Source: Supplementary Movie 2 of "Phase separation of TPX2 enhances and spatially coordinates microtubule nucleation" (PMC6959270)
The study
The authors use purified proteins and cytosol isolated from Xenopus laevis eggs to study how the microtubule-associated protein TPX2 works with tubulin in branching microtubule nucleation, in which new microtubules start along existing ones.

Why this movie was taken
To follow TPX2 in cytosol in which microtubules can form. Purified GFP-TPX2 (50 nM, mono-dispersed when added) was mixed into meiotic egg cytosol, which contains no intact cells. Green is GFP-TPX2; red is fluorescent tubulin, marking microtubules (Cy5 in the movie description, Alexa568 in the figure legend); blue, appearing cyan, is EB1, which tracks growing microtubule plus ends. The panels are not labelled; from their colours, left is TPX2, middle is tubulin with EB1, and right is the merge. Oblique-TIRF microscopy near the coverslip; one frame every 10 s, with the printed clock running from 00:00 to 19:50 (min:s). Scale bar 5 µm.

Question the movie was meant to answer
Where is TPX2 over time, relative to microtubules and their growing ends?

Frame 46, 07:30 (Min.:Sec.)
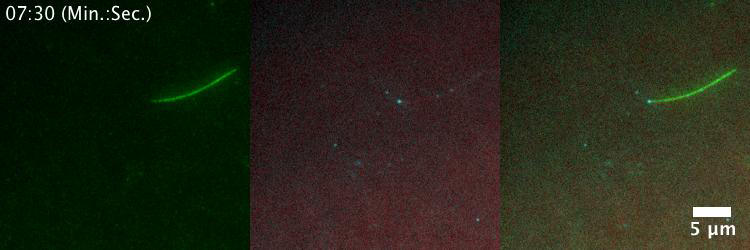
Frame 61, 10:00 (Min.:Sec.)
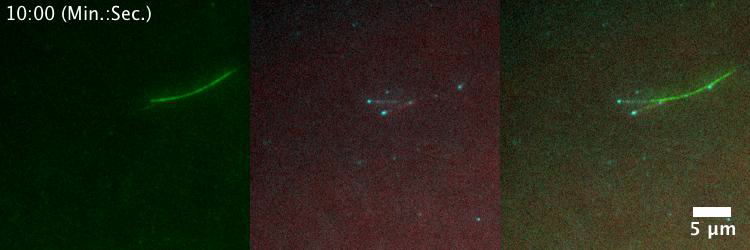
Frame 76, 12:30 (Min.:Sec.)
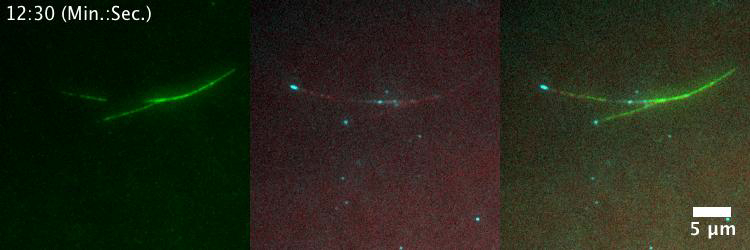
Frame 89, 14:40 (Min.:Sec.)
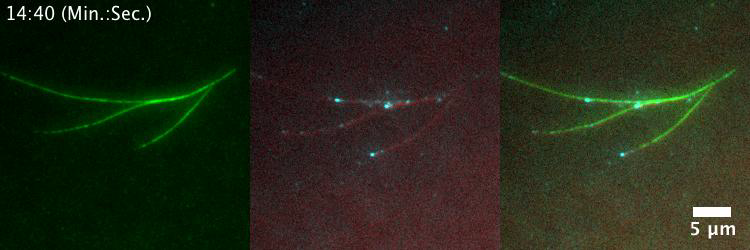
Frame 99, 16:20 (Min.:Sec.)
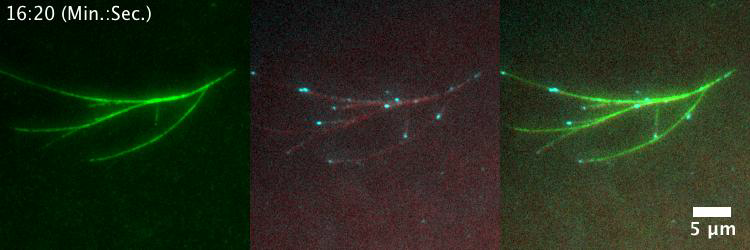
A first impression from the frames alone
The TPX2-free gap matches the lattice the mother built while growing slowly, like a lasting record of growth state. The notes report the gap but do not compare both of its edges with the tip's history. In the frames, the old-side edge sits where TPX2 stopped when the mother nearly stalled (~07:30). The outer edge lies close to where the tip was around 10:40-11:00, when growth began to accelerate from roughly 2 µm/min. Lattice made before and after that slow phase takes TPX2, but lattice made during it stays bare until about 13:10. The lattice may keep a structural or nucleotide state, set by growth speed, that TPX2 can read. This is inference. A simple age-dependent loading model predicts the opposite order, because the older gap should fill before the newer outer stretch.

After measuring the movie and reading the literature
Slow-grown microtubule stretch keeps EB1, lacks TPX2
One microtubule in frog egg cytosol nearly stalled and then regrew slowly, leaving a six-micrometre stretch that held extra EB1, a protein normally found at growing tips, and took up almost no TPX2 for up to about four minutes while younger lattice loaded it; three shorter pauses on two other microtubules left no comparable gap.

The limits come first. The clear gap is on one microtubule. Of four pause-and-resume events I could measure, it follows one; another is weak and two show none. The paper's other movies that I opened cannot test it.

TPX2 normally follows a growing microtubule in this cytosol with a short lag. On the first, or mother, microtubule it arrives about 10-40 s behind the tip on the oldest lattice and mostly within about a minute on the newest. Between them a stretch of about 6.5 µm stays almost empty, with edges fixed to about a pixel for more than 20 frames. Tubulin runs through it undiminished, so lift-off from the illumination does not explain it. Younger lattice loads before older lattice, which simple ageing cannot give. This part of the observation is right.

The proposed match to slow growth is half right. The outer edge lies where the tip sped up, near 11:00. The inner edge lies where growth resumed after a near-stall at 07:30-08:10, and lattice made just before that stall, just as slowly, loaded promptly. Slow lattice on daughter 1 loaded later and less than its fast part, but was not bare; slow lattice on daughter 2 loaded almost normally. Growth speed alone is therefore a poor rule, though nothing else here grew slowly for so long.

The filling also needs correcting. A second EB1 comet crosses the gap around 13:10-13:30, and TPX2 appears one to three frames behind it with the usual step. This is most simply a second microtubule, and it shows that TPX2 was available and visible there. The mother's own stretch may never have filled.

What distinguishes the gap is EB1, about twice as high as on lattice of matched age. Across positions, EB1 opposes TPX2 more strongly than any circular shift of the data gives, but within the gap there is no such relation, so this is one block contrasted with the rest.

I infer that this regrowth made lattice that stays EB1-binding and resists TPX2. Structural work places the two at a similar location with opposite lattice effects, so this is plausible, but cause and lattice state are untested, and an incomplete lattice remains possible. A short pause is not enough: daughter 2 paused twice without a gap.

The source figure shows the gap at 14:00 without comment. The nearest paper I opened reports age-related TPX2 loading. I found no report of a TPX2-poor, EB1-holding stretch; it needs many more microtubules.

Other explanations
1. Growth speed at birth alone sets TPX2 loading (first reading), about 0.2. For: outer edge at the acceleration; daughter 1's slow stretch loads later and to a lower level than its fast part. Against: pre-stall lattice at 1.4-1.7 µm/min loaded promptly; daughter 2 at 1.8 µm/min loaded in 4-6 frames; rate correlation no better than chance shifts, 12 of 26, and -0.04 outside the gap. Prolonged slow growth remains untested beyond the mother.
2. EB1 or another tip factor held in the gap physically blocks TPX2, about 0.25 and overlapping the best explanation. For: complementary signals, similar location on the lattice. Against: no within-gap relation; correlation only.
3. The gap is an incomplete microtubule, or the outer part is a different one, about 0.2. For: boundary at stall and regrowth. Against: tubulin not reduced, though too noisy to exclude a few missing protofilaments.
4. Height or illumination, about 0.05. Against: EB1 and tubulin as bright in the gap, sharp fixed edges, second microtubule's TPX2 visible there.
5. TPX2 depletion or age-dependent loading, about 0.05. Against: younger outer lattice and daughter 1 load meanwhile.
6. Compression, drift or splicing, below 0.03. Against: smooth frame differences, edges stable to 1 px.

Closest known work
Nearest, PMC6519983 (opened, passages): GFP-TPX2 in Xenopus extract binds slowly, sits on older lattice, leaves new plus ends mostly bare. Same proteins and assay. What is left as new: here an older stretch stays bare while younger lattice beyond it loads, and the bare stretch holds EB1.
PMC5679754 (opened, passages): cryo-EM; TPX2 wedge at a similar location to EB1, opposite lattice effects. Same: makes antagonism plausible. Differs: no persistent segment or growth history; TPX2 insensitive to 13 or 14 protofilaments, which argues against protofilament number as cause.
PMC7280784 (opened, passages): CLASP repair; cites EB and GTP-tubulin build-up along shafts after CLASP loss. Differs: no TPX2.
PMC10284871 (opened, passages): structure of the TPX2 C-terminal part on microtubules; no EB1 competition in the passages returned.
Abstract only: PMC13229199 (EB1 at GTP-islands after spastin damage), PMC6742484 (EB1 on open lattice), PMC8713758 (lattice defects affect later growth). None mentions TPX2 in its abstract.

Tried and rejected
Pause-and-resume as sufficient cause: rejected by daughter 2, two pauses and no gap. My earlier claim that daughter 2 near-stalled at its end was wrong: it came from a kymograph by image row, and along its arc it grows on there. Daughter 1 as a clean repeat: withdrawn, since its tip wavers and the EB1 value includes the stalled comet. EB1 as a graded predictor: fails inside the gap, +0.18. Growth speed alone: weakened, though daughter 1 gives it some support. Mother filling at 13:10: better explained by a second microtubule. Height, illumination, drift and TPX2 depletion: rejected. One-sided EB1 background was contaminated by a fixed spot near x = 131 and was replaced by a two-sided one. Tip 1 track after frame 76 failed and was not used. Ordinary correlation p-values are not used, as positions on one filament are not independent.

